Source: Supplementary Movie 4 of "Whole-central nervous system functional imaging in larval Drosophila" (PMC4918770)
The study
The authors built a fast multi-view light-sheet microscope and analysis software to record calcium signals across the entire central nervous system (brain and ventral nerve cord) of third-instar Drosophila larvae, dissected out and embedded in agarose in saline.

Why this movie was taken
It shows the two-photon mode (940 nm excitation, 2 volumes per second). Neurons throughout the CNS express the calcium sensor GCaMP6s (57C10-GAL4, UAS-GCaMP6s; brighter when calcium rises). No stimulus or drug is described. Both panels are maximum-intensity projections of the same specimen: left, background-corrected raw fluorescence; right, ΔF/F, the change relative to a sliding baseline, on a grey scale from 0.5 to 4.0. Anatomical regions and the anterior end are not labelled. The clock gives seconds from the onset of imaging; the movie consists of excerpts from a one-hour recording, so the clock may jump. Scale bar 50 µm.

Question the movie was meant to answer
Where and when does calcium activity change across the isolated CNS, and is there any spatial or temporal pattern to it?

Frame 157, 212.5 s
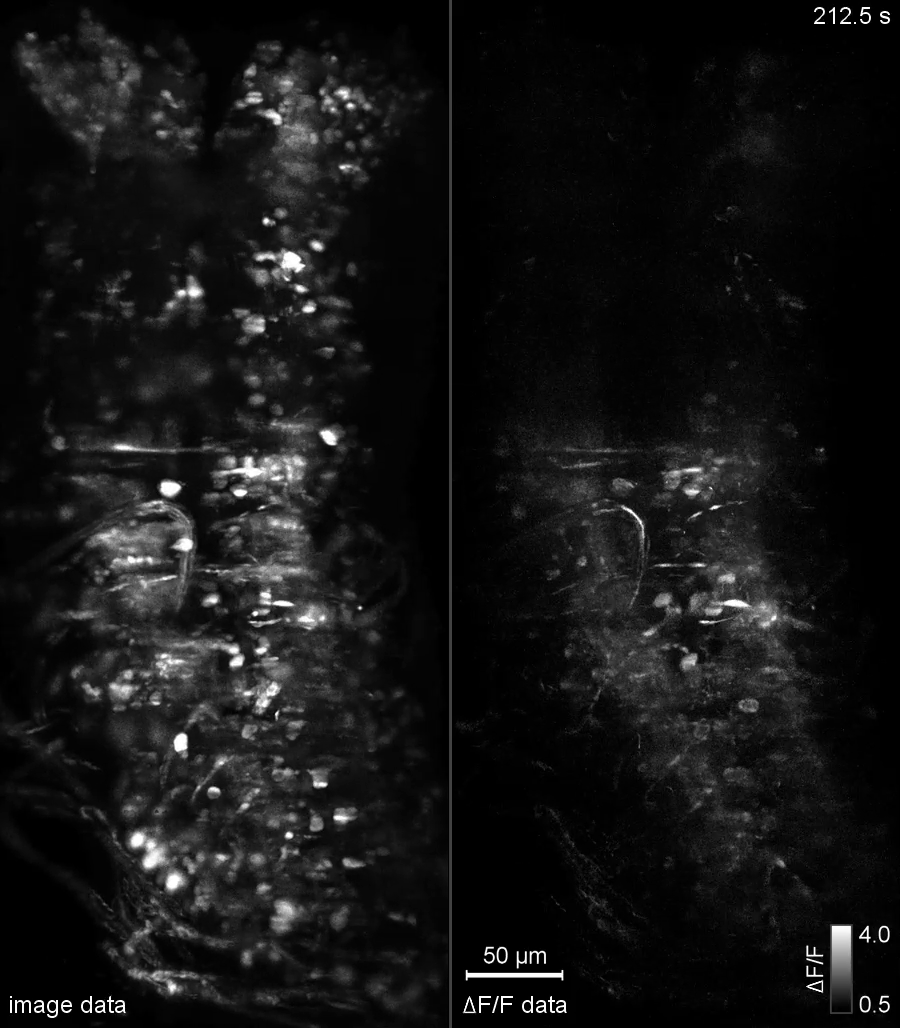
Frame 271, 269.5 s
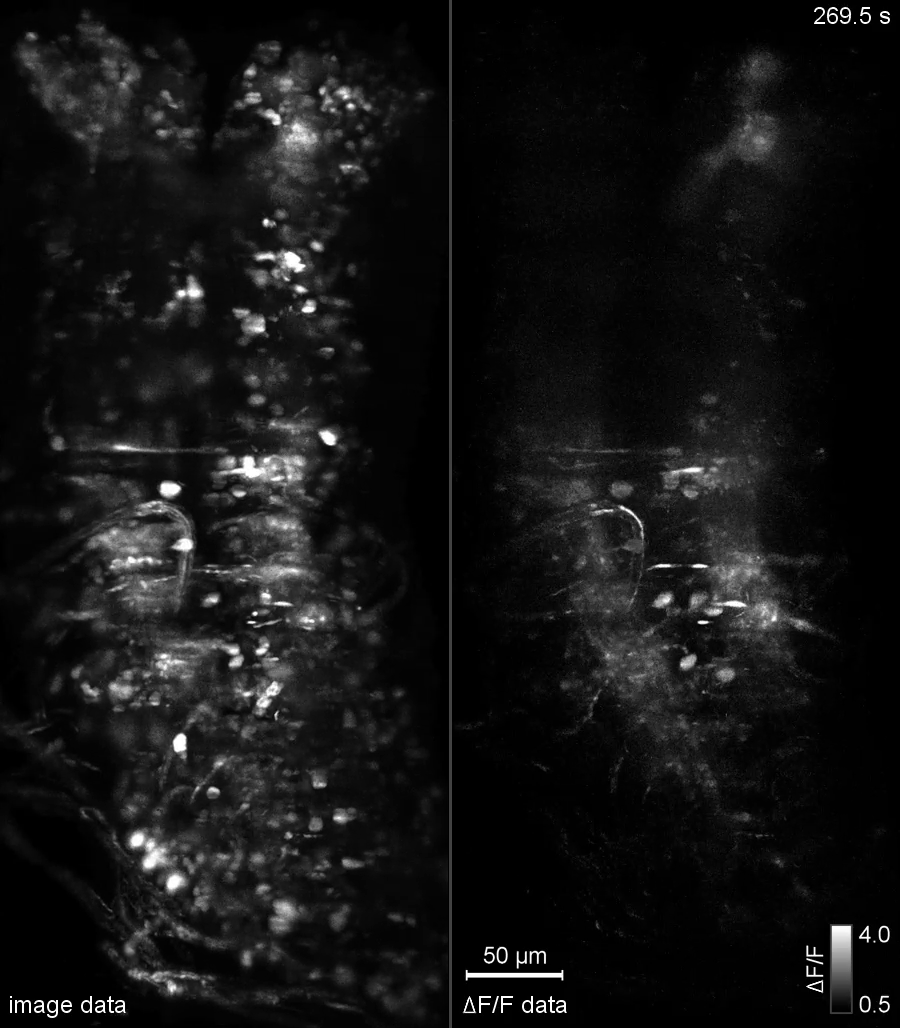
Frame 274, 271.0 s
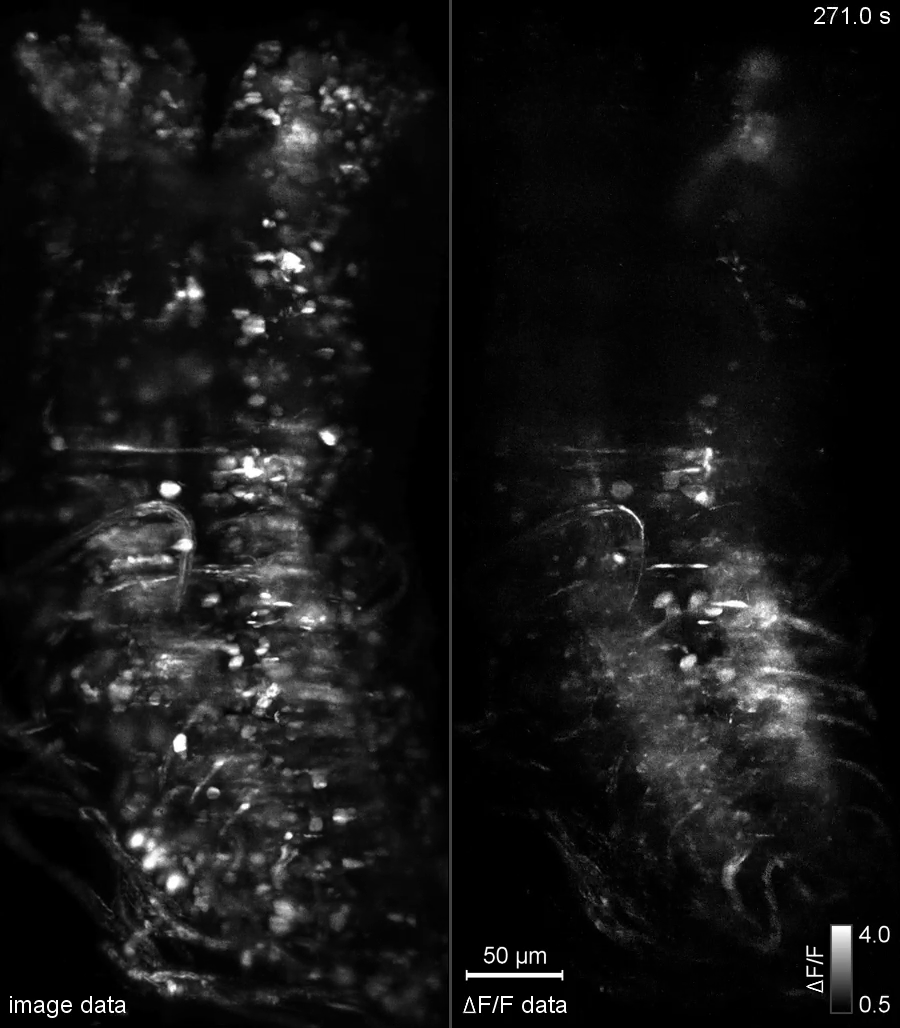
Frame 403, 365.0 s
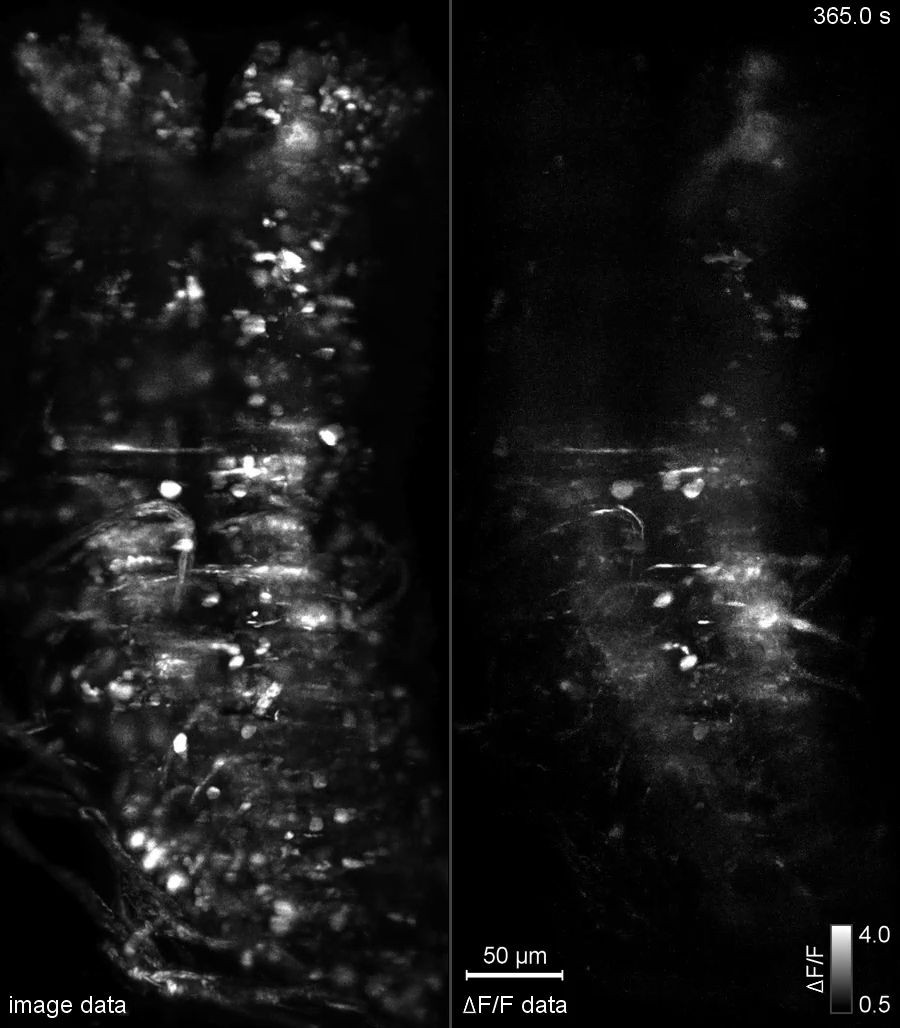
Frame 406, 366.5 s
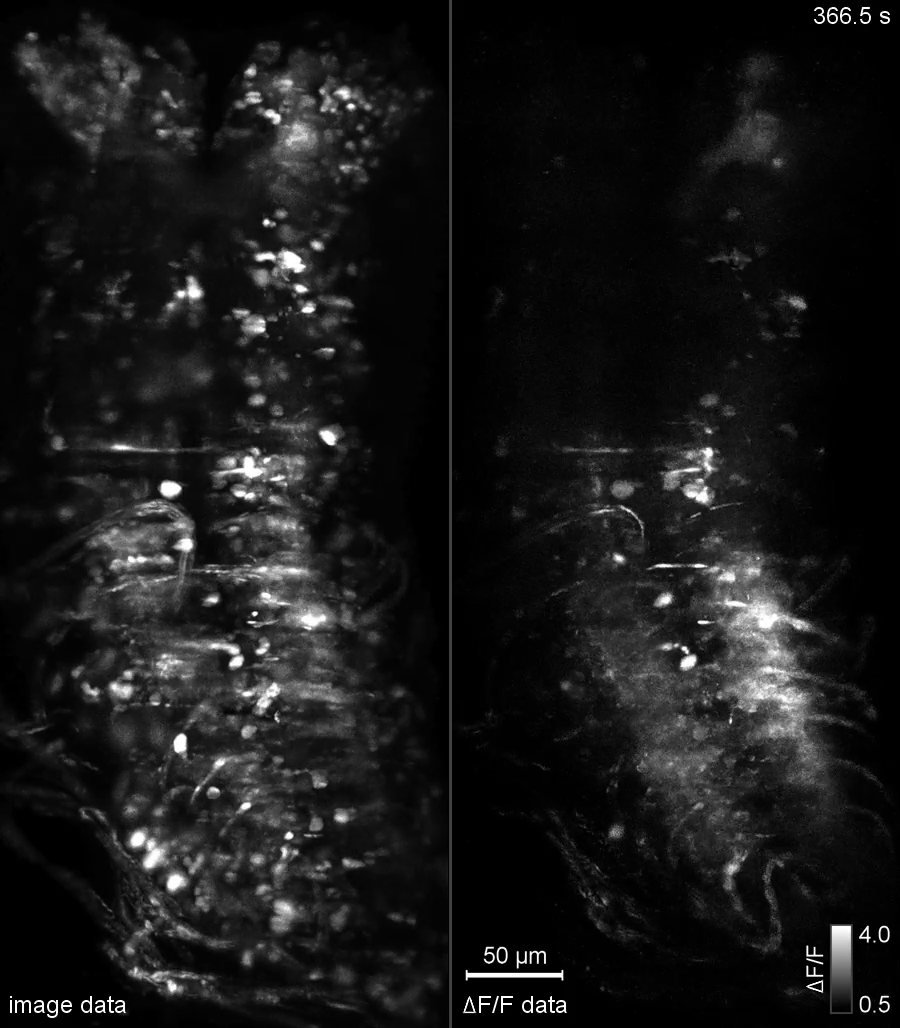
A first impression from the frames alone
One oblique neurite seems to be recruited by backward-type waves and not by build-up or by the forward-type wave. Seen: the process is weak at 23 s and strong at 39.5 s. It is still lit at 57.5 s, after the neuropil has gone silent. It is lit again after or during the waves at 208-217, 272-287, 368, 693, 883.5 and 970-977 s. It is absent or near absent in build-up frames just before waves (205, 269.5, 365, 690, 882, 960-961.5 s). It is not evident during the bilateral pulse bout (429.5-431 s) or at the tip pulses (747, 871.5 s). It is not evident at the forward-wave crest (808.5 s), and at most faint at 819 s. It looks brightest and longest in bouts with several waves (39.5 and 978 s). Established: direction-selective interneurons exist in larval crawling circuits. Inference: this neurite could belong to a direction-selective neuron whose calcium adds up over successive waves and outlasts them. The notes list it only among general fibres. Only one forward wave is available, so selectivity is unproven.

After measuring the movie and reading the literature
A fibre lit by backward activity waves
In one isolated fly larva nerve cord, a thin nerve fibre lit up in all 7 bouts containing backward-crawling waves and stayed nearly dark in the only forward wave and in tail-only pulses, much like backward-only neurons others have already described.

The limit first: this movie has one forward wave, so backward-only recruitment cannot be proven from it, and the full hour is not available.

The larval nerve cord runs two opposite programs: activity travelling tail to head (forward crawling) or head to tail (backward). The reader proposed that one oblique fibre near the front of the cord joins only the backward program.

The fibre is real: a beaded line in ΔF/F and raw panels, in tissue that moves less than a pixel. It brightened in 7 of 7 bouts with backward waves, to 116-197 grey levels against about 1 when quiet. It stayed at or below 22 in 4 of 4 tail pulses and at or below 17 in the 1 forward wave. In one bout a tail pulse failed to recruit it and a backward wave eleven seconds later succeeded. Build-up gives a small signal, usually 10-20 but up to 40 once.

Could it echo overall activity? A delayed, thresholded copy of the neuropil fits the other bouts well (R2 0.91) but predicts 98 for the forward bout where 17 was seen. The nearby right-side A1-A2 hotspot predicts 54 and is itself backward-preferring. Direction and hotspot recruitment therefore cannot be separated with one forward wave.

The memory idea is undecided. The signal grew from about 69 to 142 over four waves in one bout, and about 1.3-fold in the others, but single waves already reached 116-134. Decay is only modestly slower than neuropil. Slow calcium or sensor decay is enough.

Other patches behave alike: at most 16 off the fibre pass the same test. In a second specimen the fibre is not resolved. One selected midline soma responds in 3 of 3 backward bouts and 0 of 4 forward bouts, but it misses the first wave of its bouts, and other selected somata respond partly in forward bouts. This is partial support for the class, not a repeat of the fibre.

The source paper shows direction-dependent somata and, in this very specimen, somata that stay high after backward waves begin, without a forward comparison for it. Later work describes backward-only neurons directly: Seta and Leta, A18b, Ifb-Bwd, Canon. Leta, in T3 with a midline-crossing axon and no posterior-burst activity, resembles the fibre most; identity is inference.

Verdict: a confirmed observation whose selectivity is plausible but rests on one forward wave, and which adds a case to a known kind.

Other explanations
1. Recruitment depends on the right-side A1-A2 hotspot crossing a level, not on direction itself (about 25%). For: R2 0.90 in the training bouts, and the hotspot is itself backward-preferring. It predicts the A8 bout well (13 versus 18 seen). Against: predicts 54 versus 17 for the forward bout and 38 versus 17 for the tip bout; the hotspot ramps in build-up while the fibre mostly steps. Not excluded with 1 forward wave.

2. Delayed total neuropil calcium (about 8%). For: R2 0.91 in the training bouts. Across the whole movie a thresholded neuropil model explains more variance (0.88) than backward-wave times alone (0.74). Against: forward 98 versus 17, A8 54 versus 18, tip 55 versus 17.

3. Artefact: depth change, display scaling, or hidden by brighter neuropil in projection (about 5%). For: mid part fades late. Against: drift <=0.6 px, visible in raw data, dark in the forward bout but back at frames 982-1171.

Separate question, compatible with the above: true integration over successive waves, about 15%; slow indicator or calcium decay explains the growth equally well.

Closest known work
Nearest: PMC6037780 (opened; Park 2018). Same: pan-neuronal imaging found a dorso-medial structure in anterior neuromeres active specifically in backward waves; Seta (T1) and Leta (T3) are active in backward but not forward waves, with midline-crossing axons, and Leta unlike Seta is not active in anterior or posterior bursts. Differs: identified cells, many waves, optogenetic tests. Left as new here: only this unidentified fibre in this recording, with a tail pulse and a backward wave in one bout giving opposite outcomes.

PMC6097840 (opened): A18b, backward-only, receives MDN input only in A1.
PMC8134441 (opened): Canon/A18g, backward-only abdominal ascending neurons.
PMC6572865 (opened): Ifb-Bwd and Ifb-Fwd, each active in one direction.
PMC4637366 (listed in checks, not opened): forward and backward fictive waves.
A check listed no title or abstract on accumulation over successive backward waves; this is a limited search.

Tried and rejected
Finding depth and parent soma from Movie 3's side views: first run ran out of memory; the second recovered the fibre in the dorsal view only, with many unrelated side-view peaks. The soma at (692,492) as parent: not supported, it ramps in build-up and is active in the tip and forward bouts. Raw-panel traces: contaminated by neighbouring neuropil, so not used as measurements. Mid segment as main readout: dropped because of an unrelated blob at frames 510-590 and the late fading. Automatic wave directions in Movie 2 disagree with the kymograph for a few waves (e.g. frames 876-891, 2321), so bouts were compared. My earlier draft took some first-wave peaks from windows that included the second wave, and counted all other selective patches as 17; both are corrected here.

